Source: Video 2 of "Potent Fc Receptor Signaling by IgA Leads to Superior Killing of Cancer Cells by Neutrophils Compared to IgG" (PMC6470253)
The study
The authors compare therapeutic antibodies of two classes, IgA and IgG, for how human neutrophils respond to antibody-coated tumor cells. They measure tumor cell lysis, Fc receptor expression, binding and signaling, and film the cells live.

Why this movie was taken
It is the IgG half of an IgA/IgG pair. A431-HER2 tumor cells (A431 cells transduced to express HER2) were seeded the day before, labeled with calcein (cytosolic dye, green) and filmed with unstimulated neutrophils freshly isolated from human blood, in 5 μg/ml anti-HER2 IgG1 (trastuzumab). The neutrophils are not labeled and are seen only in the grey transmitted-light image. TO-PRO-3 (red) stains DNA that becomes accessible, and is used to report tumor cell lysis. Single panel, widefield microscope, 40× oil objective, 37°C and 5% CO2. One frame every 30 s; the printed clock runs from 0 to about 49.5 min. Scale bar 20 µm.

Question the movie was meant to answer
With IgG1 present, how do the neutrophils move and interact with the adhered tumor cells, and does the state of the tumor cells change over time?

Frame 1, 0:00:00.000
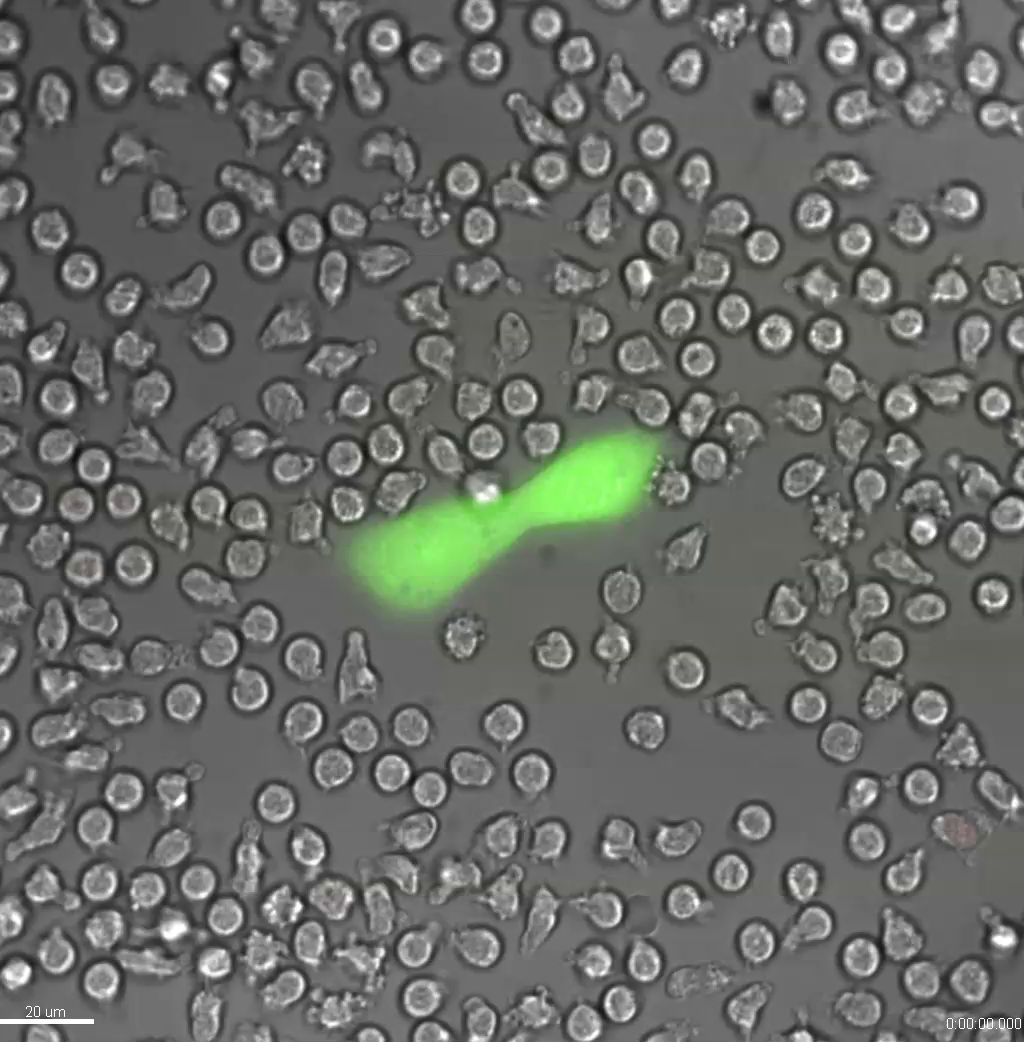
Trastuzumab (IgG1) should coat HER2 on the A431-HER2 tumor cells, leaving its Fc tails for neutrophils to grip. In human neutrophils generally, the activating FcγRIIa competes for IgG with the far more abundant FcγRIIIb, a lipid-anchored receptor that signals weakly. Unstimulated cells carry little high-affinity FcγRI. When engagement is strong enough, neutrophils spread on the target, tear at its membrane and can lyse it, and in other settings they release attractants such as LTB4 that draw in more neutrophils. The movie tests how far IgG1 takes unstimulated cells along this path.

At time zero the tumor target is intact: calcein fills two broad lobes joined by a narrow waist, probably two adjoining cells, and no TO-PRO-3 marks their nuclei, so their membranes still hold dye in and keep the DNA stain out. The neutrophils greatly outnumber the target but are scattered rather than massed on it, with only a few at its margin. Many are round and resting; others are polarized, with a front and a trailing tail, or ruffled and blebbed, so some are already motile or activated, perhaps by isolation and contact with the glass. Faint TO-PRO-3 in an unlabeled cell far from the target suggests an occasional dying neutrophil, not tumor lysis.

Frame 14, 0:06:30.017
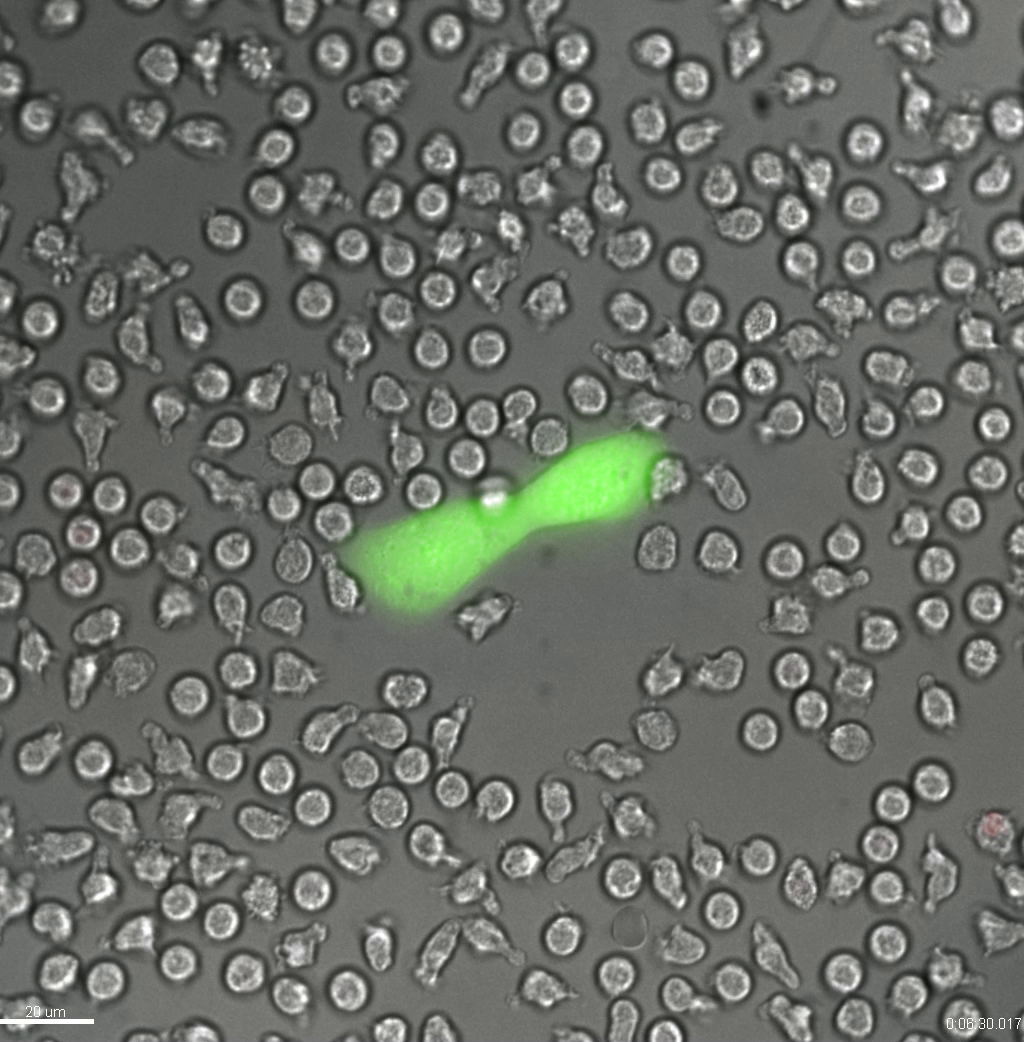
The neutrophils are patrolling rather than swarming. Polarized cells repeatedly change shape and position between the round ones, but they do not gather on the target: neutrophil cover close to it is about the same as at time zero, which argues against a strong attractant so far. The space just below the tumor cells has emptied, yet this need not reflect a lack of attraction. Loose round cells drift several micrometers toward that side while the adhered pair stays fixed, so the pair may simply shelter it.

Local contact is more telling. The blebbed neutrophil at one end of the tumor pair stays there throughout, then in the last minute or two loses most of its blebs and presses a smoother body against the tumor edge. This is probably adhesion strengthening, perhaps through Fcγ receptors and the integrin Mac-1, though the movie cannot identify the receptors. Another neutrophil now lies elongated against the opposite end.

The tumor cells keep their shape and calcein and exclude TO-PRO-3, so contact has not visibly breached them. TO-PRO-3 is stronger in the distant unlabeled cell, supporting neutrophil death there.

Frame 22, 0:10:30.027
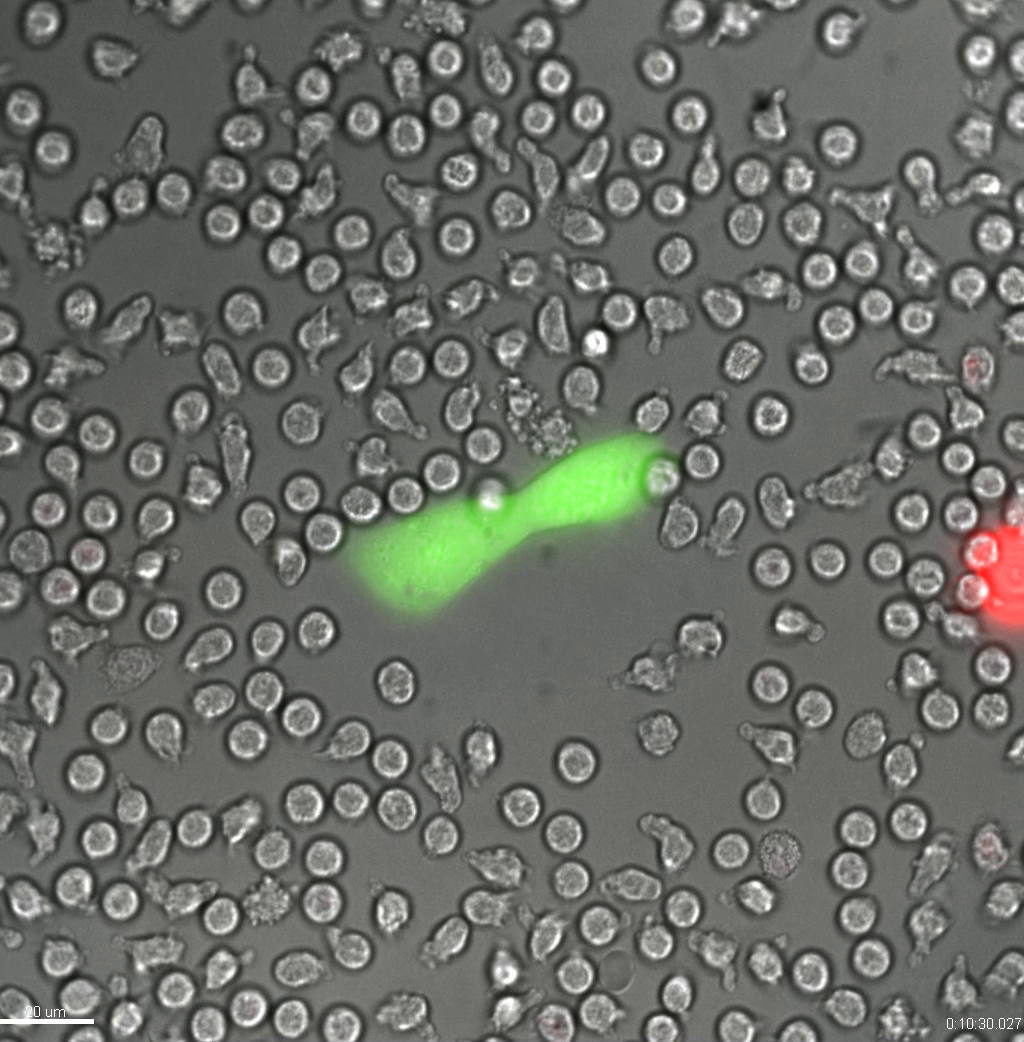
The IgG1-coated tumor pair is still intact: it keeps its outline and calcein, and its nuclei exclude TO-PRO-3. The intensely TO-PRO-3-positive body that enters from the field edge around 10 min is larger than a neutrophil and lacks visible calcein. It is probably a dead tumor cell or clump drifting in with the loose round cells. Because it arrives already stained, it does not show that neutrophils lysed a target here.

Neutrophil contacts remain few and unequal. The neutrophil at one end of the pair lengthens briefly, then rounds up but stays attached while others move. My earlier reading of strengthening adhesion therefore holds only in part: it is held, perhaps by Fcγ receptors, but does not keep spreading. The neutrophil at the opposite end has left. A few polarized cells now loiter near the occupied end, possibly a weak local cue, but chance traffic would look similar. Faint TO-PRO-3 in another neutrophil suggests continuing sporadic neutrophil death.

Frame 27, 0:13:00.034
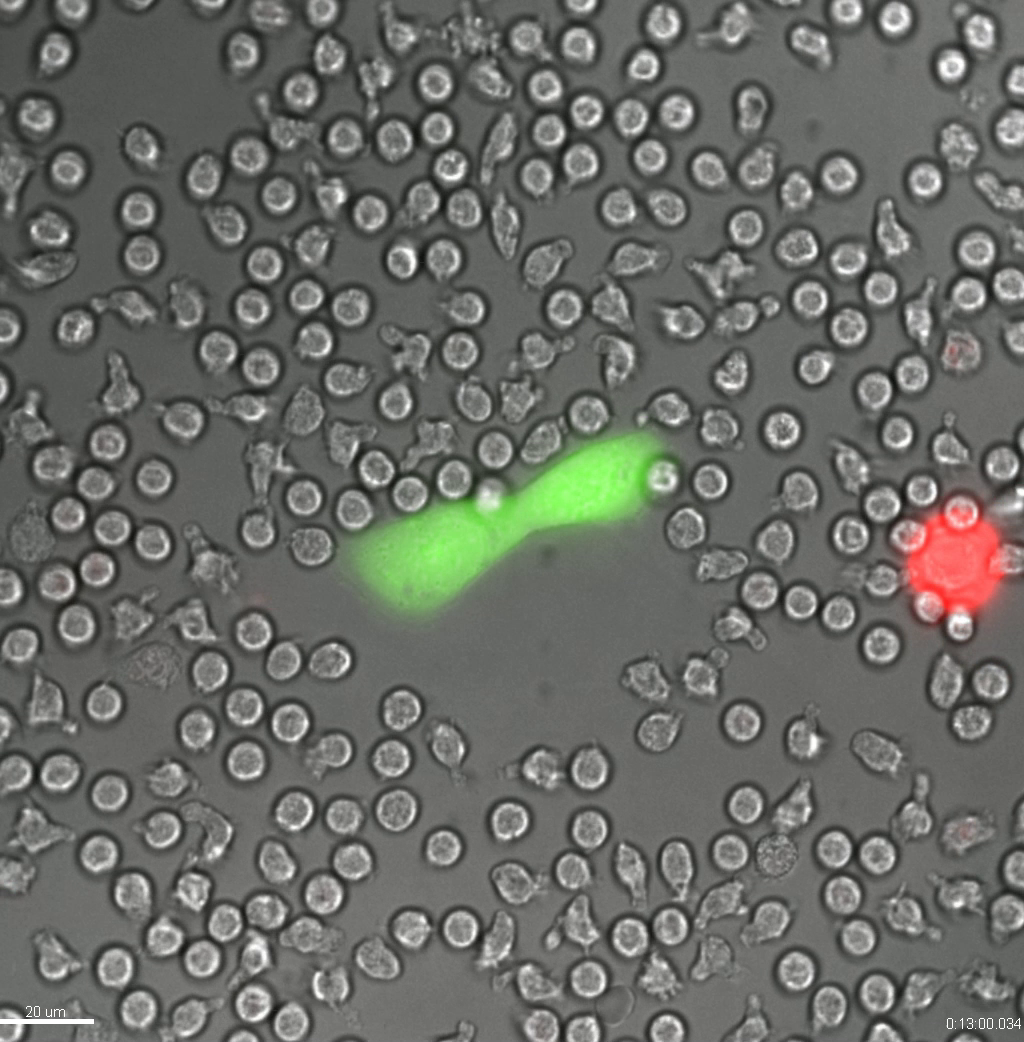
The dead tumor cell at the field edge is now ringed by about six neutrophils, as it comes fully into view as a single round, TO-PRO-3-filled body about 23 µm across, so not a clump. At least one neutrophil on its leading edge was already crawling there before the body reached it, so some of the ring comes from collision. Trastuzumab still bound to its HER2, or signals exposed by dying cells, could then hold them. In the last 30 s the body lurches about 8 µm inward, much farther than the loose round cells drift, with a neutrophil pressed against its outer side; pushing or tugging could contribute, but the movie cannot show the force. It still says nothing about killing here.

The living pair remains intact, with calcein retained and TO-PRO-3 excluded. The neutrophil at its end stays put and round, and others line its upper margin without flattening onto it: contact without the spreading expected of strong Fcγ receptor engagement. Motile cells keep passing without massing.

One correction: two faintly TO-PRO-3-positive neutrophils keep changing shape, so they are probably not simply dying; they may carry stained DNA debris, inside or on their surface.

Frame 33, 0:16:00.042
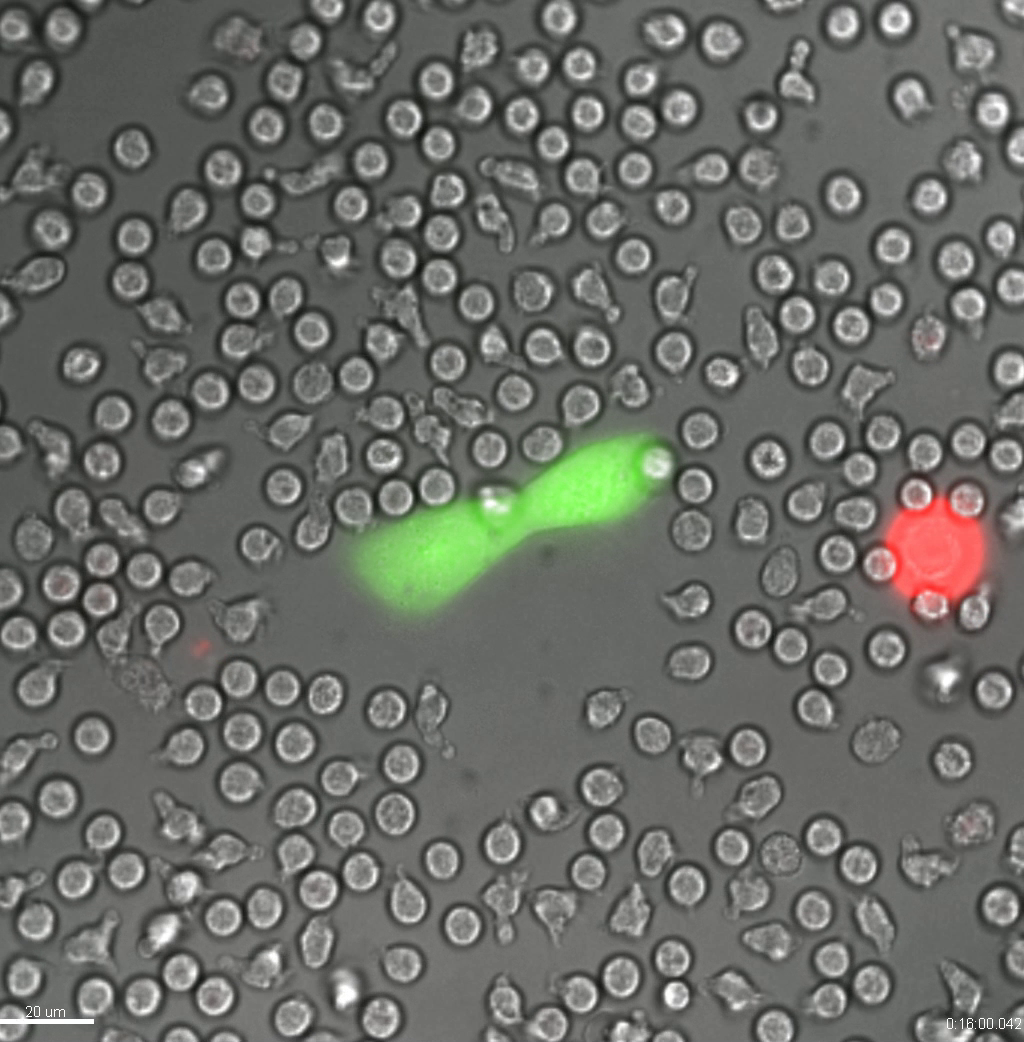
The IgG1-coated tumor pair is still intact after 16 min, retaining its calcein and shape and excluding TO-PRO-3. The change is at two small contacts. The neutrophil at one end has shifted slightly inward, so its round body now overlaps the tumor tip. At the waist, the neutrophil has become broader and irregular in the notch. Both probably adhere or probe actively, but neither flattens widely over the target, and motile neighbors still pass without gathering there.

Around the dead tumor cell, one neutrophil has left, but about five remain at its rim as it moves about 5 µm toward the pair. The loose cells nearby share only part of this sideways motion and also drift downward, while the dead cell does not. This favors attachment over chance crowding, perhaps through IgG–Fcγ receptor binding. None visibly engulfs it.

A small TO-PRO-3-positive fragment drifts among the neutrophils, brightening and fading probably as it crosses focus. Its presence supports the idea that the spots on shape-changing neutrophils are DNA debris rather than their own exposed nuclei.

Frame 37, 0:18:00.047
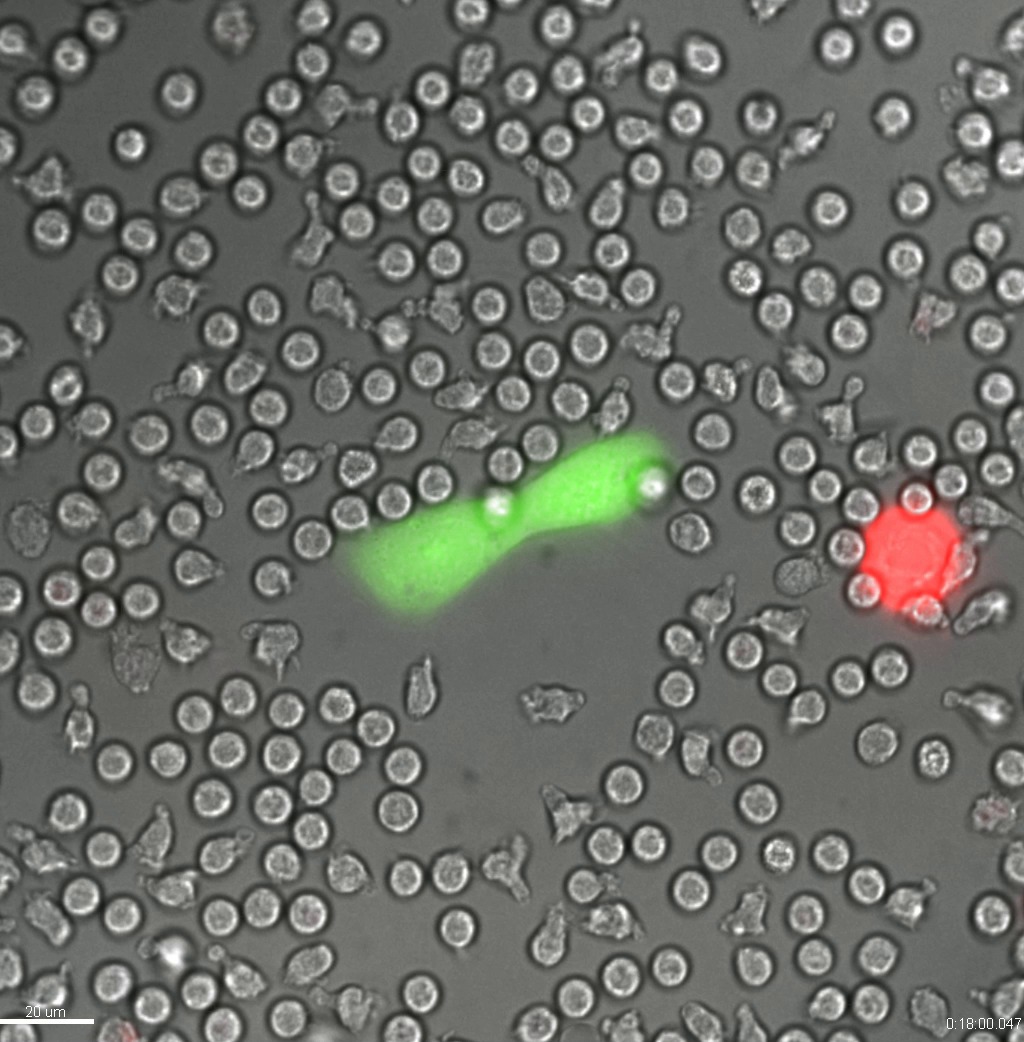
The dead tumor cell, not the living pair, now draws the more active contact. A polarized neutrophil reaches its outer side at about 17:30 and by 18:00 lies elongated and irregular along the rim, unlike the round cells already there. It arrived by changing shape, so active migration is likelier than passive drift. Trastuzumab engaging its Fcγ receptors, or exposed death signals engaging other receptors, could drive this spreading; the movie cannot tell which. Contacts on the opposite side also increase, but there the dead cell has drifted toward round neutrophils, so collision may explain them. No neutrophil has visibly engulfed it.

The living pair keeps its calcein and excludes TO-PRO-3. The neutrophil at the waist rounds up again, so its earlier broadening was transient probing rather than progressive spreading. The one at the tip slides slightly along the edge but stays attached, and a motile neighbor now lies elongated near the upper margin. Contact is sustained, still without visible breach.

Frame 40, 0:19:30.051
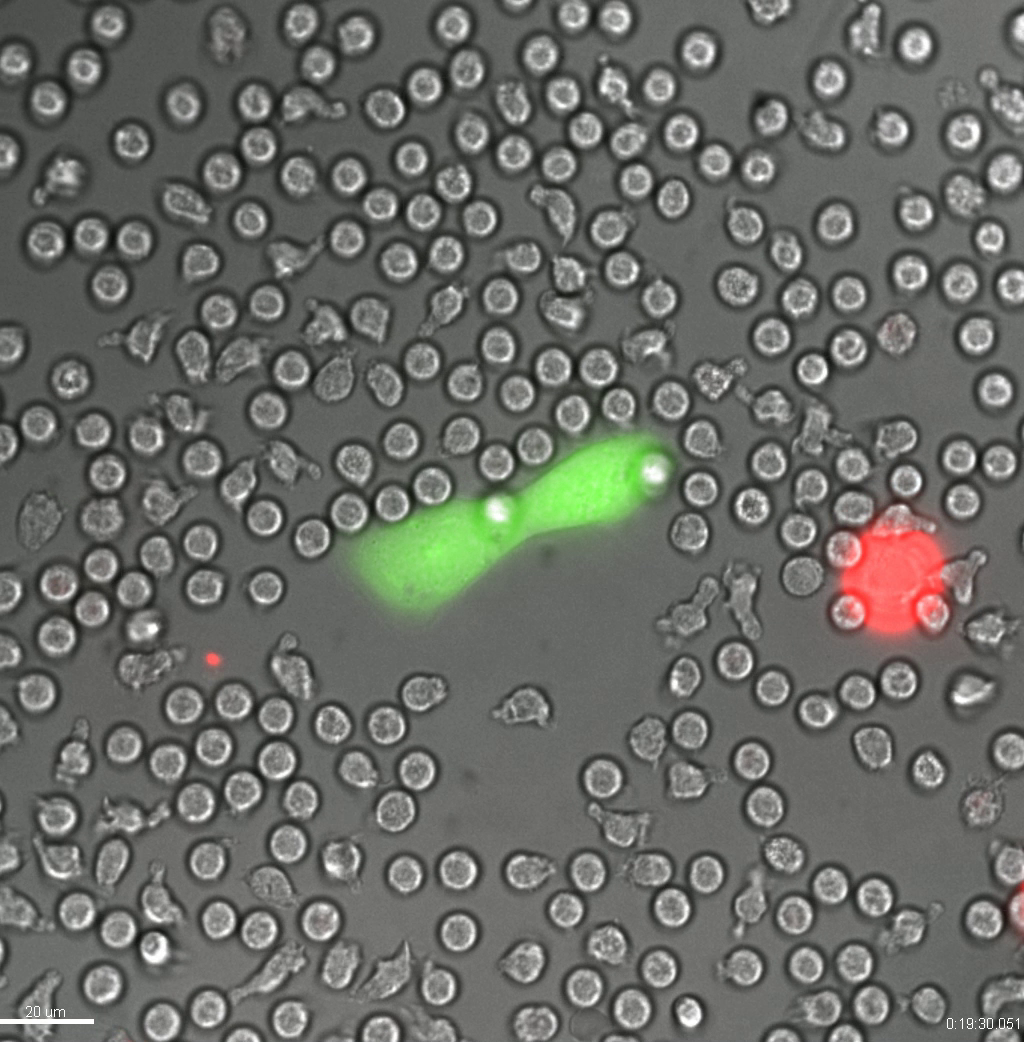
Neutrophils are now actively exploring the dead tumor cell rather than steadily engulfing it. One with an irregular, ruffled body moves around the rim from the outer side to the top, and by 19:30 lies flattened there. A second, wedge-shaped neutrophil touches the outer side only by a narrow point, its tail directed away. The spreading I described at 18:00 therefore did not become a stable wrap. Such make-and-break contact suggests actin-driven probing, perhaps through Fcγ receptors on residual trastuzumab or receptors for death signals. The round neutrophils differ in grip: one at the lower rim moves several micrometers with the dead cell, so it is probably bound, while the one at the top loses contact.

The living pair still retains calcein and excludes TO-PRO-3. Its tip and waist neutrophils stay round and in place, so lasting contact alone has produced no visible lysis. Another TO-PRO-3-positive body begins to enter at the field edge already stained, so it is not evidence of killing here.

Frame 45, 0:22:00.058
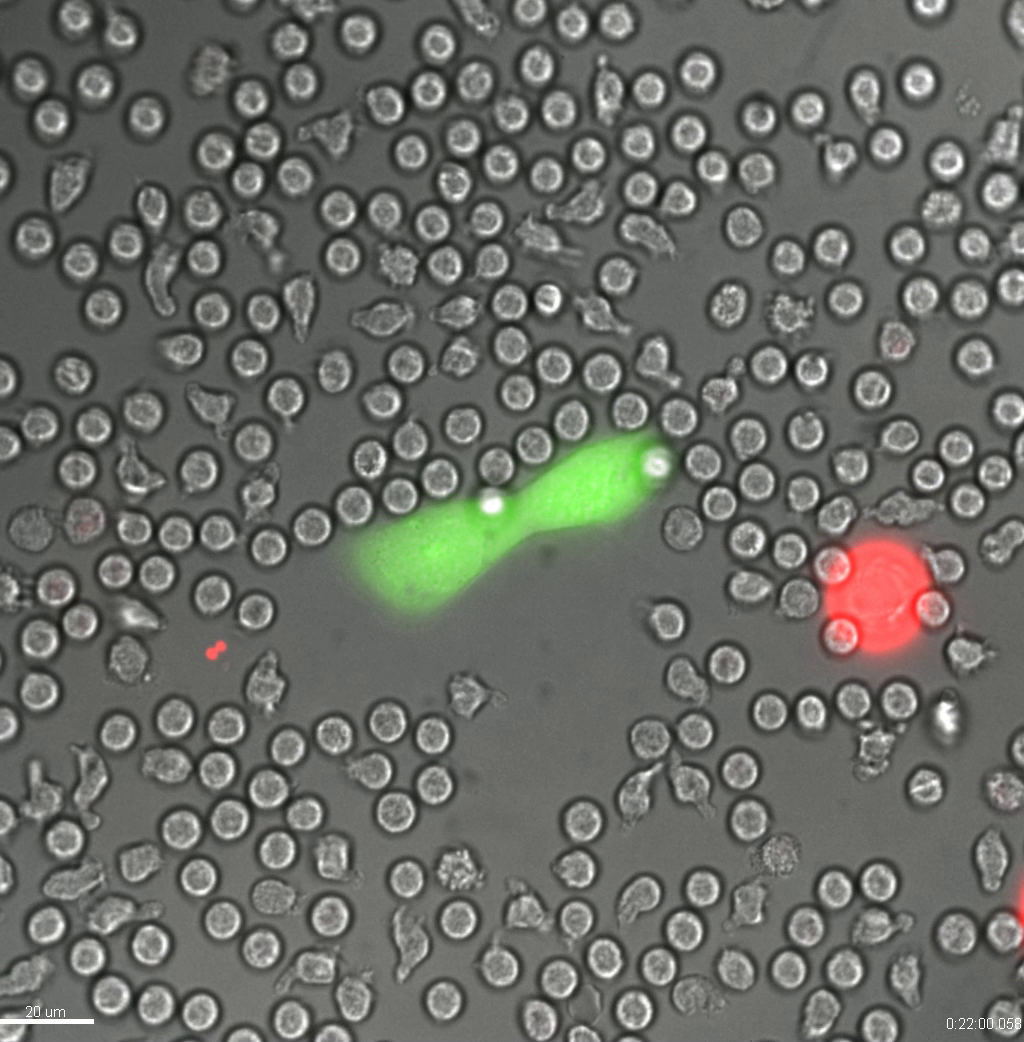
A neutrophil gives up its hold on the dead tumor cell, so even the most active contact here is reversible. The cell flattened over the top of the rim withdraws from about 20:30, narrows to a thin strand still pinned to the rim at 21:00, and is free by 21:30. The strand is probably a retraction tail, with the last adhesions holding while actomyosin contraction pulls the body away. No visible TO-PRO-3-positive piece leaves with it, so there is no sign it bit off stained material. The wedge-shaped neutrophil on the outer side rounds up and stays near the rim.

Three round neutrophils keep their grip as the dead cell drifts about 5 µm; two hold their places on it while the third shifts around the rim. They are bound, but still do not engulf it.

The living pair retains calcein and excludes TO-PRO-3. Its tip and waist neutrophils stay compact, so IgG1 has still produced neither spreading nor visible lysis.

